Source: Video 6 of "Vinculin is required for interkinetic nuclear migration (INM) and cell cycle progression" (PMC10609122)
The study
Neural stem cells of the embryonic neural tube span the epithelium from apical to basal surface, and their nuclei change position along this axis during the cell cycle (interkinetic nuclear migration). The authors test what the actin-binding protein vinculin and myosin II do in these movements, using knockdown or a drug.

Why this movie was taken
It is the drug condition of the basal-to-apical set; companion movies show control and vinculin-knockdown slices. Chick embryos were electroporated at stage HH12 with a control shRNA, membrane-GFP (green, cell outlines) and H2B-RFP (magenta, nuclei), so only transfected cells are labelled. After 8–10 h, 250 µm slices were cultured in 12.5 µM blebbistatin, a myosin II inhibitor. Confocal, 40× objective, one image about every 5 min. Single panel, apical left and basal right, as printed; the clock runs from 00:00 to 05:50, read as h:min. The white line is the authors' track of one nucleus. No scale bar is visible in the frames supplied. The caption cites Fig. 4 B for stills, but the text places this movie with Fig. 5.

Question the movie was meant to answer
How does the tracked nucleus move along the apical-basal axis when myosin II is inhibited?

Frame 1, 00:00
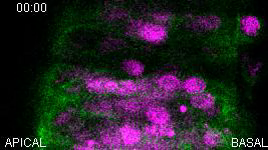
The chick neural tube wall is a pseudostratified epithelium: each neural stem cell spans from the apical (lumenal) surface to the basal surface, and its nucleus shuttles along that length. Normally S phase occurs basally, the nucleus moves apically in G2, the cell divides at the apical surface, and daughter nuclei return in G1, which lets many cells share a limited apical surface. What drives the apical trip varies: other work implicates dynein on microtubules in rodent cortex and actomyosin contraction in zebrafish retina. Blebbistatin holds myosin II in a state that binds actin weakly, so this slice tests whether a nucleus can still travel apically without that contractility.

At the start the wall is still organised: H2B-RFP nuclei lie staggered at many depths, as expected of cells out of phase, while membrane-GFP is stronger toward the apical and basal margins, where fewer labelled nuclei lie. Several mid-wall nuclei are elongated along the apical-basal axis, probably squeezed within narrow cells, while some basal ones are rounder. I see no clear mitotic figure at the apical surface. One small, compact H2B body may be a dying cell's fragment. No track is drawn yet, and one frame cannot reveal movement or cell-cycle phase.

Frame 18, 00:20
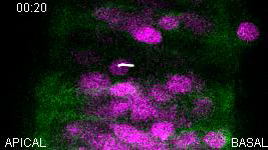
The tracked nucleus travels toward the apical surface despite blebbistatin, but it soon loses momentum. It lies in the sparsely labelled gap between nuclear clusters and shifts apically over the first 10 minutes by most of its own length. It then barely advances, and by 00:20 it has slipped back slightly, leaving a net gain of over half a nuclear length. The isolated nucleus at the basal edge shifts much less, so slice drift explains only part of the move.

A short apical shift is therefore possible with myosin II inhibited. Microtubule motors could be pulling the nucleus, neighbours could be displacing it passively, or some myosin activity may remain. The slowing might reflect missing contractile force, but 20 minutes cannot separate that from an ordinary pause, and H2B alone does not show that the cell is in G2.

The nucleus also dims, probably by leaving the focal plane. The compact H2B body is gone by 00:10; it may have moved out of focus or been cleared.

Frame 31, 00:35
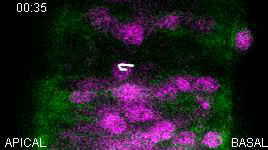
The tracked nucleus is now rocking back and forth instead of progressing toward the apical surface. It slides basally by about half its own length over 10 minutes, then recovers most of that by 00:35, ending close to where it stood at 00:20. The isolated nucleus at the basal edge shifts slightly apically throughout, and the nearest bright neighbour barely moves, so bulk slice drift does not explain the basal swing.

With myosin II inhibited, the nucleus is still movable but does not hold its apical gain. Actomyosin may normally supply push from behind or resist slipping back, while opposing microtubule motors or jostling neighbours probably move it. Brief reversals may also occur in untreated cells, so this needs the control movie.

The stall is not universal: the bright nucleus in the cluster across the gap moves apically by over half its length, though it also dims and changes shape, so a focus change may contribute.

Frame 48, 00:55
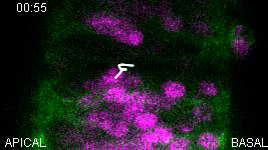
The tracked nucleus resumes its apical movement after a pause, so the earlier rocking was not a permanent stall. It makes little net progress until about 00:45, then shifts apically by nearly half its length in 10 minutes, slightly past its earlier furthest point. The new track segment runs diagonally, but nuclei at several depths, including the one at the basal edge, drift sideways in the same direction. That component is therefore probably slice movement. The apical part is more local: a bright nucleus deeper in the cluster moves slightly basally, while one nearer the basal surface moves apically.

Advance in bursts suggests that the force moving the nucleus under blebbistatin is intermittent or poorly sustained. Microtubule motors, residual myosin activity or displacement by crowding neighbours could all produce it. The nucleus also brightens, so it has probably returned toward the focal plane.

A small H2B body now sits beside the basal-edge nucleus; it could be a fragment or another nucleus entering focus.

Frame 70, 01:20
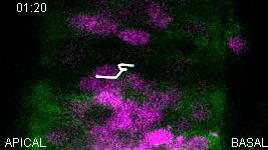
The tracked nucleus continues the apical run that began after 00:45, speeds up, then stops and slips back under blebbistatin. Its body advances without a pause until about 01:05, gaining some two-thirds of its length since 00:55 and about one full length in the whole 20-minute run. The drawn track trails the body by about one image and reaches its tip at 01:10. By 01:20 the body has slipped basally by roughly 30% of its length, though a fainter neighbour overlaps it there. The basal-edge nucleus drifts apically much less, so most of the run is local.

The nucleus has now covered well over one nuclear length but remains inside the wall, short of the apical surface. Inhibiting myosin II therefore has not abolished apical travel here. Two runs separated by rocking, each ending in a slip, fit intermittent microtubule pulling or passive crowding, with actomyosin perhaps normally sustaining or locking in the gains.

Across the gap, two touching nuclei separate: the apical one advances while its neighbour nearly holds position and elongates. Nuclei thus still move independently. The small H2B body beside the basal-edge nucleus vanishes by 01:00, so its identity stays unresolved.

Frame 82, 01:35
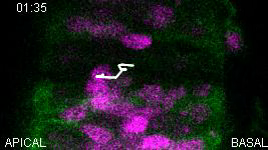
The tracked nucleus is stalled again partway through the wall, after a run that brought it nearer the apical surface. The small kink added behind the track's apical tip marks a brief basal step, matching the slip of its body at 01:20. By 01:35 the nucleus has edged apically by perhaps a quarter of its length, but the basal-edge nucleus shifts apically by about half that distance, so little of the gain is clearly its own. Its outline also looks less elongated, though it now overlaps neighbours, so I would not call this mitotic rounding.

Nuclei in the adjoining cluster keep moving in opposite directions: a bright one beside the tracked nucleus moves apically by about a third of its length, while another deeper in the cluster moves basally by roughly half a length. Drift cannot produce both. Movement in both directions therefore continues under blebbistatin, perhaps through microtubule motors or displacement by neighbours, and crowding could be holding the tracked nucleus back. Several nuclei brighten or sharpen, probably because the focus changed.

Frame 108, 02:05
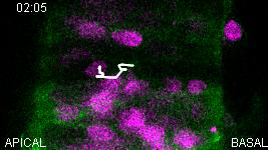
The tracked nucleus remains stalled about midway on its apical journey while myosin II is inhibited. Its new track runs almost entirely along the wall, not toward the apical surface. The basal-edge nucleus and several cluster nuclei shift the same way, so much of this is probably slice movement, although the amount varies across the tissue. By 02:05 the nucleus looks elongated and extends apically beyond its track end. That may be the start of another run, or only a change in tilt or focus.

Earlier I suggested that crowding could be holding it back. That now looks less likely: by 01:50–02:05 labelled nuclei overlap it much less, yet it makes no clear run, though unlabelled neighbours could still obstruct it. Weak or intermittent driving force fits better.

Across the gap, the bright nucleus advances apically by about a third of its length by 01:50, then holds. Short runs therefore remain possible under blebbistatin, perhaps through microtubule motors or residual myosin activity.

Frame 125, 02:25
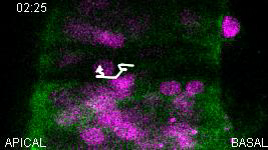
The tracked nucleus still fails to progress apically, and the possible run raised at 02:05 does not follow. Its labelled body becomes rounder and slips basally by just over 40% of its length, all of it by 02:15, then roughly holds. Both its apical and basal edges move, so this is not only rounding, and the basal-edge nucleus shifts slightly apically, so drift does not explain the slip. The authors' track makes a small apical loop and then a short basal step, ending near the nucleus's apical side.

Apical movement is not blocked across the wall: the bright nucleus across the gap advances steadily by about half its length, and one deep in the cluster moves apically by perhaps more, although blurring suggests focus changes too. These cells therefore have some apical driving force under blebbistatin, possibly microtubule motors or residual myosin activity. Differences in cell-cycle phase could explain why the tracked nucleus stalls, as could poor retention of its gains.

Several small H2B bodies now lie in the basal cluster, possibly fragments of dying cells.

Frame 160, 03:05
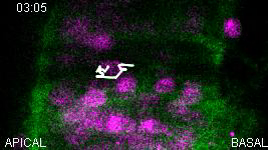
The tracked nucleus is now losing ground, rocking back toward the basal side while myosin II is inhibited. It drifts basally by about 40% of its length by 02:45, regains nearly all of that by 02:55, then slips again, ending roughly a quarter of a nuclear length basal of where it was at 02:25. The basal-edge nucleus barely shifts, so this is local. The authors' track now steps basally by a similar amount.

Several other nuclei move apically. The bright one across the gap holds until about 02:50, then advances by roughly a third of its length, and one in the adjoining cluster does much the same by 03:05. Apical force therefore still exists in this tissue, probably from microtubule motors or residual myosin activity. What the tracked nucleus seems to lack is sustained drive or a way to hold its gains, which actomyosin might normally supply. Without a cell-cycle marker, though, I cannot exclude that it is simply not in G2.

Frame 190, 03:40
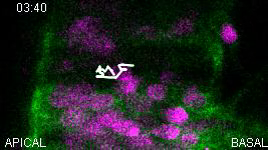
The tracked nucleus keeps losing ground under blebbistatin, and this now looks like a sustained basal retreat rather than a wobble. The authors' track adds another basal step of roughly a third of a nuclear length and now ends about halfway between its most apical point and its start. Its sideways part is probably slice movement, since the basal-edge nucleus shifts similarly, but that nucleus also drifts slightly apically, so drift does not explain the retreat. The tracked nucleus dims and lies against a bright neighbour, so I rely on the track for its position.

Apical movement persists nearby: a nucleus basal to that neighbour advances by up to half its length, mostly after 03:25, and becomes rounder. Deeper nuclei seem to shift basally, although focus changes make their identities uncertain. Some force still moves nuclei, perhaps microtubule motors, residual myosin activity or crowding. The retreat fits poor retention of apical gains without actomyosin, but a nucleus in G1 could also move basally.

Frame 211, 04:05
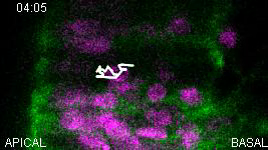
The tracked nucleus makes no measurable progress under blebbistatin: its basal retreat has slowed nearly to a halt. Its track gains only a tiny basal step by 03:55, about a tenth of a nuclear length, which runs into the track's own earlier line and is easy to miss. A dim H2B body behind the track's basal part could be this nucleus, but its bright neighbour fades beside it from about 03:50, so I cannot separate them reliably.

Other nuclei still travel apically while the basal-edge nucleus barely shifts along that axis. An elongated basal-cluster nucleus advances by roughly half its length, mostly after 03:55, and its stretched shape fits squeezing through a narrow cell. The bright nucleus across the gap edges apically by only about a fifth of its length, and overlapping signal makes even that uncertain. Another bright nucleus seems to jump almost a full length by 03:55, but a dimmer nucleus coming into focus could explain that.

So the drug has not frozen the wall: microtubule motors, residual myosin activity or crowding probably still move nuclei. Two round nuclei at mid-basal depth hardly move, perhaps because of cell-cycle phase.

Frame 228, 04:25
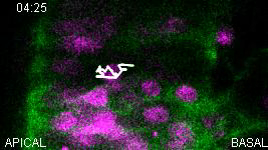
The tracked nucleus still shows no measurable apical travel under blebbistatin. Its track gains only a barely visible stub by 04:25, and the dim H2B body behind its middle stays in place. This body is now easier to separate from the neighbour that has faded beside it and lies close to the track's tip, so it may be the tracked nucleus, but its identity remains uncertain. If it is, it has lagged slightly, because the apical and basal membrane-GFP margins both shift apically by roughly a quarter of a nuclear diameter. That drift also accounts for most of the movement of the two round mid-basal nuclei.

Other nuclei appear to outpace the drift. The bright nucleus across the gap gains modestly. The elongated basal-cluster nucleus advances to 04:15, then seems to run over half its length to join a bright apical group by 04:20, although overlap or a focus change could mimic this. Some apical drive therefore probably persists, from microtubule motors, residual myosin activity or crowding. The tracked nucleus's stall may reflect poor force transmission or its cell-cycle phase.

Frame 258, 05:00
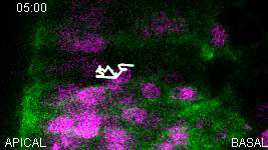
The nucleus that may be the tracked one has no apical run under blebbistatin and may now be retreating again. The track gains nothing, but the dim H2B body behind it stays put until about 04:50, and by 05:00 a body lies about half a nuclear length more basal. Tissue drift is apical, as shown by the apical margin and basal-edge nucleus, so it cannot explain that step, although another nucleus entering focus could.

A mid-basal nucleus, almost still until 04:35, then advances by nearly its own length by 04:50, more than twice the drift. It blurs on the way and sharpens by 05:00, so its identity is likely but not certain. Its equally rounded neighbour holds position, and the bright nucleus across the gap shifts slightly basally. Such cell-by-cell differences fit cell-cycle phase or local microtubule pulling, residual myosin activity or crowding. They suggest the drug leaves some apical drive, which the tracked nucleus apparently cannot use or sustain.

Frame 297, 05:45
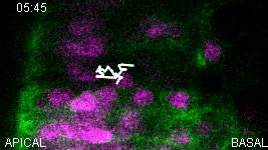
The tracked nucleus ends the movie far short of the apical surface, still not making an apical run with myosin II inhibited. The authors' track resumes with a small basal step by 05:15, then turns mainly sideways with a slight apical return, so its net apical-basal change is almost nil. The basal-edge nucleus moves the same way sideways and also drifts apically by about a third of a nuclear length, as do both round mid-basal nuclei, so the tracked nucleus actually lags behind its tissue. The new segment ends at the dim H2B body, which is therefore probably this nucleus.

Over the whole record, the track keeps about 40% of its greatest apical gain, roughly 0.7 nuclear length. Drift more than accounts for that: both tissue margins have moved farther apically, by nearly one nuclear length at the apical side and more at the basal side. Judged against those margins, the nucleus lies about half a nuclear length or more basal of its starting depth. Brief advances followed by lost ground suggest that myosin II helps sustain or retain apical movement, with microtubule motors or residual myosin perhaps supplying the runs. A G2 marker would be needed to exclude a cell-cycle explanation.

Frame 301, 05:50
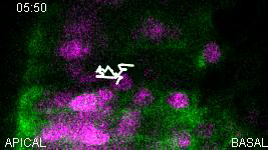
The tracked nucleus makes no further apical progress, so the recording ends with it stranded inside the wall under blebbistatin. The track gains nothing, and the dim H2B body beside its tip shifts apically by only about a tenth of its width, little more than the basal-edge nucleus does. That body is centred slightly basal of the track tip, so the track alone slightly understates how far basal the nucleus lies.

Across the gap, diffuse H2B signal resolves into a compact nucleus nearer the apical surface. I would not call this a run: its apical edge barely moves while the basal part of the signal disappears, so an overlapping nucleus has probably left focus. Cluster nuclei also sharpen or dim within these five minutes.

The final position still fits poor retention of apical gains without full myosin II activity, but one nucleus of unknown cell-cycle phase cannot establish that.

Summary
Neural stem cells span the neural tube wall, and their nuclei normally move apically in G2 to divide at the lumen. Here blebbistatin inhibits myosin II, leaving microtubule motors, residual myosin or crowding as possible movers. The tracked nucleus advanced within 00:10, rocked until about 00:45, then ran apically by about one nuclear length to 01:05–01:10. It stalled and rocked within the wall to about 02:05, slipped basally by 02:15, and retreated further by 03:40. From 03:40 to 05:50 it was dim and made no new apical run. The track keeps about 40% of its greatest gain, but the tissue itself shifted apically by more than that. Relative to the wall's two margins, the nucleus went from roughly 45% of the wall's depth to about 31% at its best, and finished near 53%, slightly basal of where it began. Other nuclei advanced meanwhile, so the drug did not freeze the wall. The pattern fits poorly sustained or poorly retained apical movement, but a cell-cycle effect remains possible.

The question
Under blebbistatin, the tracked nucleus moves irregularly: short apical advances, pauses and basal reversals, without reaching the apical surface. In the companion control movie, the tracked nucleus also dithers for about an hour, but then crosses more than half the wall in some two hours with only brief pauses, and its chromatin condenses as the cell rounds at the apical surface. The contrast supports a need for myosin II in sustained travel. The answer is clear for this nucleus's path but only partial for myosin II's role. Frames from 00:00 to 01:20 show the advance, 02:25 shows the stall with the first sustained slip, and 04:25 and 05:50 show the lost ground. The nucleus is dim late on, so its final position rests partly on the authors' track. The control nucleus visibly enters mitosis, whereas this one has no G2 marker, so the pair may not be matched in phase; more tracked nuclei are needed.

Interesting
1. Nuclei in the same slice behave differently. The bright nucleus across the gap advances by more than one of its own lengths beyond drift by about 03:30, and the signal there ends in the apical third of the wall. Myosin dependence may vary with cell-cycle phase or crowding. I am moderately sure, as overlap and focus changes weaken its identity later. Test: track many nuclei with a FUCCI or PCNA reporter, with and without dynein inhibition.

2. No clear mitotic figure appears at the apical surface in nearly six hours, although bright nuclei lie nearer that side late on; the control slice shows more than one rounded cell with condensed chromatin there within about four hours. Nuclei might be delayed before division, but few labelled cells, dimmer detail and a single focal plane could explain it. Confidence is low. Test: phospho-histone H3 staining and z-stacks, against vehicle.

3. The wall becomes slightly thinner, by about 6–7%, because the basal side shifts apically more than the apical margin. A rough measure of the control slice shows no thinning. Myosin inhibition might relax tissue shape, or the slice may tilt or settle. Confidence is low. Test: measure wall thickness in three dimensions in drug- and vehicle-treated slices.

